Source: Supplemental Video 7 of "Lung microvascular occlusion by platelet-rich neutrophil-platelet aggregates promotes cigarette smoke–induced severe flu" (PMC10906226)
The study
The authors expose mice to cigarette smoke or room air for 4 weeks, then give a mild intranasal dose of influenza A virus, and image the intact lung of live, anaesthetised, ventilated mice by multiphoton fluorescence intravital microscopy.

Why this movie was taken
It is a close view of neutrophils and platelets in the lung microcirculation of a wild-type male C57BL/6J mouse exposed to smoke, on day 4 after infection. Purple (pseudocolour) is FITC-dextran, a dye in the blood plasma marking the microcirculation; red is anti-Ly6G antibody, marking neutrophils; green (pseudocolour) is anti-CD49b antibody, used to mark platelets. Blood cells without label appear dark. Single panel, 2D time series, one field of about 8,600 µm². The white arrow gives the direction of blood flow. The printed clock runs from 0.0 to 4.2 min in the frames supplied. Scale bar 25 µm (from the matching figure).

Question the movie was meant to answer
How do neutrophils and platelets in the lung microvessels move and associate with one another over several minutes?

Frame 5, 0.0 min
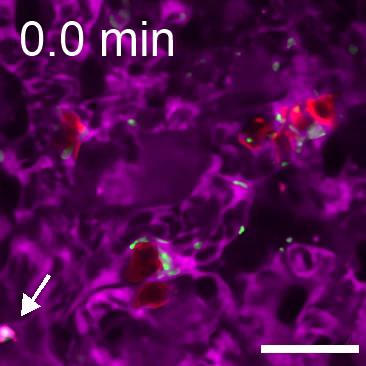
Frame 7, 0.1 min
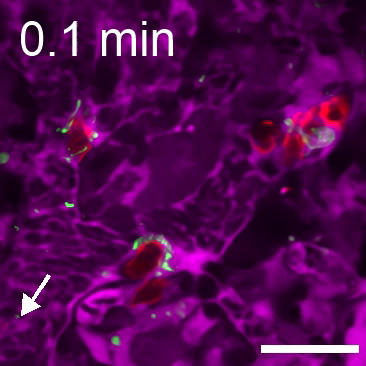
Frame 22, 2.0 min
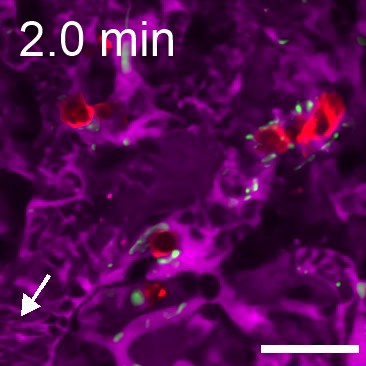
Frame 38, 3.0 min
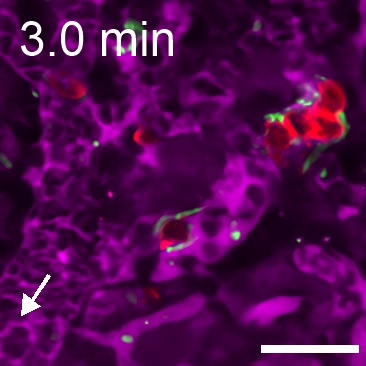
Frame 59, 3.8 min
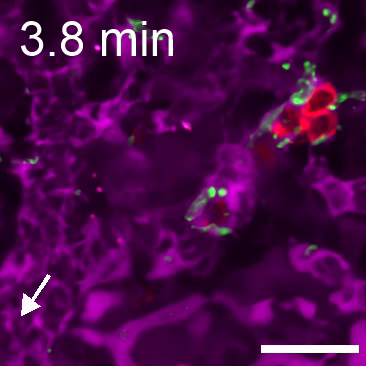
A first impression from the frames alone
A red-cell-free plasma pocket beside the lodged neutrophil gives way to moving blood cells as the neutrophil leaves. Seen: while the neutrophil is lodged (up to about frame 29) the junction is often uniformly filled with dye and nearly free of dark cells. Dark round cells are present by frame 34, and after the neutrophil departs the channel shows many sheared dark cells (clearest in frames 88, 94 and 100). Inference: the coated neutrophil may have let plasma past while excluding red cells, and its departure restored red-cell flow. This is a spontaneous unplugging event and would link platelet coating to loss of oxygen delivery rather than to complete blockage.

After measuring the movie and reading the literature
A cell-free plasma corner beside a lung neutrophil
In one mouse lung vessel, a corner beside a platelet-coated neutrophil is mostly clear plasma at first and full of dark blood cells at the end, but dark cells were already present elsewhere in the same channel and entered the corner before the neutrophil left, so unplugging is not shown.

What decides the proposed story could not be tested: red-cell flux, oxygen delivery and repetition. This is one event in one mouse, and 0 of 5 other movies opened offered a before-and-after case.

The clear pocket is real. The corner beside the platelet-coated neutrophil had a low dark-pixel fraction (0.34 or less) in 26 of 26 frames from 5-30 and in 0 of 17 from 84-100. Breathing shifts the focus about every six frames, but early against late holds when depth is matched using another part of the field (10 against 10 frames, p=0.0002). The pocket is largest in frames 21-30, where matching is poorest: none of those ten passes the strict cut-off.

The unplugging explanation is not supported. The channel is several cells wide, and dark cells were in its adjoining part in 26 of 26 frames from 5-30; in frame 19 they are streaked alongside the neutrophil. That box's median dark fraction is 0.57 early and late (p=0.46). This shows that cells were present, not that flux was constant, and that box has no positive control. Dark cells are also common in the corner in frames 31-50, before the neutrophil leaves the channel, though after it has crept about 11-15 um upstream.

After it has gone, the corner partly clears again: 10 of 19 frames at 65-83 are in the early range, with clear radius 2.9 um against 2.8 um (p=0.73). This is weaker than I first wrote. Dark fraction stays higher than in 5-20 (0.34 against 0.22, p=0.0001; matched p=0.003), and under strict matching the re-clearing from 41-62 is significant for brightness but not for dark fraction (p=0.094) or radius (p=0.23).

My preferred account, at about 55%, is a plasma-rich corner entered irregularly by passing cells. A wedge sheltered by the neutrophil is a serious rival at about 30%, because the pocket shrinks as the cell creeps away. Full red-cell exclusion followed by restored flow is about 10%. Seen is the occupancy of one corner; the cause is inferred.

The paper's Fig 3A and text report this neutrophil crawling upstream to join an aggregate, and Fig 4 defines occlusion by loss of dye; neither mentions the pocket, nor does the supplement text. Fig 3A ends at 10 min but the movie clock at 4.2, so late rates are unusable. The nearest paper opened simulates plasma leaking past a lung neutrophil. What is left as new is a single example with untested cause.

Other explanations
1. The attached neutrophil shelters a local wedge, without stopping the channel (about 30%, raised). For: 26 of 26 clear frames while beside it, 4 of 10 once it starts upstream, 0 of 17 at the end. Against: 10 of 19 frames at 65-83 are clear without it.
2. First reader's view: it passes plasma, excludes red cells, and leaving restores red-cell flow (about 10%). For: the end-to-end rise in dark cells. Against: dark or streaked cells in the same channel before departure (frame 19; 26 of 26 frames in the adjoining box) and in the corner before it leaves. Flux unmeasured, so a change in flow rate is not excluded.
3. Depth change alone (about 5%). For: six-frame breathing cycle; cross-time matches only r about 0.7-0.85; frames 21-30 poorly matched. Against: early v late survives matching.
Dye clipping is unlikely: thresholds were local and cells stay dark.

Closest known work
Nearest opened: PMC3603890 (passages read): simulated neutrophil in a lung-capillary-like constriction with plasma leaking past through gutters. Same: plasma gets by a neutrophil. Differs: simulation, squeezed cell, narrow channel, no red cells. PMC10906226 (source, opened): same cell and vessel; upstream crawling and dye-loss occlusion only. PMC12340613 (passages read): red-cell flux and oxygen during brain capillary stalls; different organ, flux measured. Not opened, abstracts only: PMC10385109 (red-cell partition in branched microchannels), PMC11710454 (neutrophil stalls in brain). Left as new: only one live-lung example of a transient cell-poor corner beside a neutrophil, with cause untested.

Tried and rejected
SVD depth score failed numerically; replaced by correlation fingerprints. Single best-match pairs were only moderately matched. Automatic tracking lost the neutrophil by about frame 60; departure was judged by eye. The adjoining-box measure has a different threshold from the corner measure and no positive control of its own; the neutrophil also crosses that box around frames 55-60. I withdraw my earlier sentence that the same code proves it is not blind; it shows dark cells present, not unchanged flux. Plasma-patch counts in other movies went mildly against a neutrophil-independent reading: 26% of patches within 10 um of a neutrophil v 18% of vessel pixels (Video 2), 31% v 25% (Video 4); crude, mixes blur with wide vessels, crashed on Video 6, not used as proof.

